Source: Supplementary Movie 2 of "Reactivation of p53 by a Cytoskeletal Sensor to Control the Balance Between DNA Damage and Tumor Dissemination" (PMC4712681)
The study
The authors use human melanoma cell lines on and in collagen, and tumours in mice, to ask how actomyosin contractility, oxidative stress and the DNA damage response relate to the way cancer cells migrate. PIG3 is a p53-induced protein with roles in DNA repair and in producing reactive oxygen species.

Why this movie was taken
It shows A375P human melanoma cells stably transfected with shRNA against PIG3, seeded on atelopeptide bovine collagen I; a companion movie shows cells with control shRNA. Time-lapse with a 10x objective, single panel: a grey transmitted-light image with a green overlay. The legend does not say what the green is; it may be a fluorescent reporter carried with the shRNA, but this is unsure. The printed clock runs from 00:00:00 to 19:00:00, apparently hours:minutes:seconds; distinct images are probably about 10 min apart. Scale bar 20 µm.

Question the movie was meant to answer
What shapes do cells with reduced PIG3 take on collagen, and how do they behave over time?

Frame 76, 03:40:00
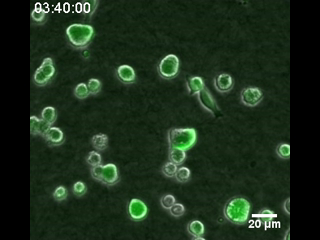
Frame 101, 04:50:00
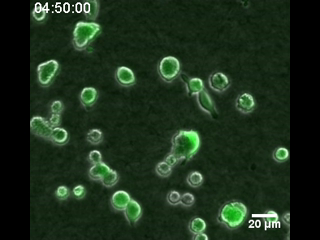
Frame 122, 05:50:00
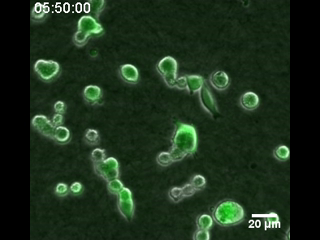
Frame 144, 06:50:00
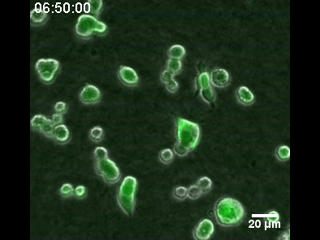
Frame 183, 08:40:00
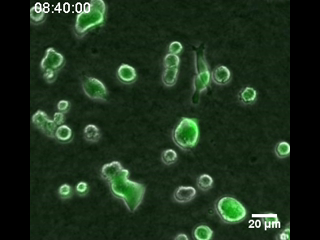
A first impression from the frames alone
Two sister cells reunite, spread and move as one apparent cell for about 13 h, then divide about 80 min apart. The frames show a division at about 03:30, one outline from 04:50, then a spindle, triangle and footed shape that looks like a single polarised cell. A round cell bulges up and divides at 17:10-17:20, and the remaining body divides at 18:30-18:40. Sister cells are known to stay linked at times by a midbody or cell-cell junctions. It is inference that the pair shared one polarity axis, or that one spread on collagen while the other rode on top. If this is common, single-cell shape scoring in this system partly measures sister pairs, and sister adhesion competes with collagen adhesion.

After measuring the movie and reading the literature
Reunited sister cells pass as one cell
After one melanoma cell divided, its two daughters closed up again and looked like a single spreading cell for about 12.5 hours, until two separate divisions about 80 minutes apart revealed two cells; four of nine other followed divisions also closed into one outline, but none of those spread like this or showed the two later divisions.

What cannot be shown comes first: these movies carry no nuclear label and no depth, so nobody can see two nuclei in the outline during the 12.5 hours in question, and neither a shared polarity axis nor one cell riding on the other can be tested.

What is seen is one clear event. A melanoma cell with reduced PIG3 divides at 03:30. Its daughters sit as a figure-eight, close up by 04:40, and by 05:10 form a near-perfect circle with the mother's area. The body puts out feet and becomes a spindle, then a triangle. At 17:00 a mitotic ball rises from it and is two by 17:20, while the rest stays spread; the rest rounds an hour later and is two by 18:40. The first reader's times are right. The word 'move' is generous: net travel is about 8 um, and the aspect ratio reaches 2 in only two of 71 images, although thin feet escape the mask.

Divisions 80 minutes apart speak against one cell with two nuclei. A newcomer is the other obvious source of the second division, because a neighbour touches the tip at 16:30. It leaves again, and the summed green is the same before and after (10.6k, then 10.8-11.0k), whereas the measure does jump while the neighbour is inside the mask (12.1k). Two sisters in one outline is therefore likely for this pair (0.85). Against it stand a possible fifth body at the end and a 20% rise in window green after the divisions.

Closing up is not the rule. Of ten births I could follow by eye, five closed into one outline and five did not: three of six with reduced PIG3, one of two in control, one of two in A375M2 vector cells. No effect of PIG3 can be claimed. Only the index pair spread as one and was later resolved by two divisions; the other four closed pairs could be binucleate.

The cause, attachment and tension beating weak matrix grip, is inference. The paper reports rounded fractions and no sister pairs in the text and figures looked at. The nearest known work shows poorly adherent fibroblast sisters staying joined and hard to tell from a binucleate cell (PMC5823655); melanoma coalescence is also known (PMC5338862). What is left is one well-followed example, and a caution for shape scoring whose size is unmeasured.

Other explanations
(1) Furrow regression giving one binucleate cell: FOR, outline and area return to the mother's within about 70 min; AGAINST, divisions 80 min apart with the second body still spread. About 0.07 for the index; not excluded for the other four closed pairs, where no second division was seen (one, born 06:10, looks bilobed again from 12:30). (2) A cell from elsewhere supplied the second division: FOR, a neighbour touches the tip at 16:30; AGAINST, it is followed leaving at 16:40-17:00 and green is unchanged. About 0.04. (3) A persistent bridge or midbody holding the pair: compatible, untested, about 0.3 as a contributor. (4) A PIG3-loss effect: 3 of 6 followed births closed in Movie 2, 1 of 2 in control, 1 of 2 in A375M2 vector; no difference can be claimed. (5) Repeated-frame artefact: excluded by using distinct images.

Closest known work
Nearest: PMC5823655 (opened in passages): fibroblast sisters without adhesion stay joined for hours by an ingressed, uncut membrane, part by traction more on stiff than soft matrix, and are hard to tell from a binucleate cell. Left as new: a melanoma pair that spreads as one outline and is resolved by its next two divisions (n = 1). PMC5338862 (opened in passages): melanoma cells including A375M coalesce in Matrigel, blocked by anti-beta1 integrin and anti-CD44; not about sister pairs read as one cell. PMC5702049 (opened in passages): about 70% of sisters in gut organoids stay neighbours. PMC12191188 (opened in passages): MSC daughters part on re-adhesion, some binucleate. PMC10104879 (abstract opening only): mitotic cells lower matrix adhesion and strengthen neighbour adhesion.

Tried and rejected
Internal boundary between sisters in the transmitted channel: at times a notch or two-layer look (05:50, 10:20), not decisive. Summed green as a nuclear counter: flat over the cycle, so only useful for joiners. Window green after the mitoses rises about 20%, so not used to count daughters. Automatic tracking of the grey pair merged with a neighbour from 05:10 to about 09:20, so read by eye. Right-edge pair also ends as one outline, but its birth is cut by the image edge; not counted. A grey cell near (203,105) was missed by the crop and not scored. The claim that reunion is common was rejected: 5 of 10 in a hand-picked set. The claim that sister pairs distort the paper's shape scores is untested. Ten literature searches found no paper on sister pairs mistaken for one polarised cell; weak evidence of absence.

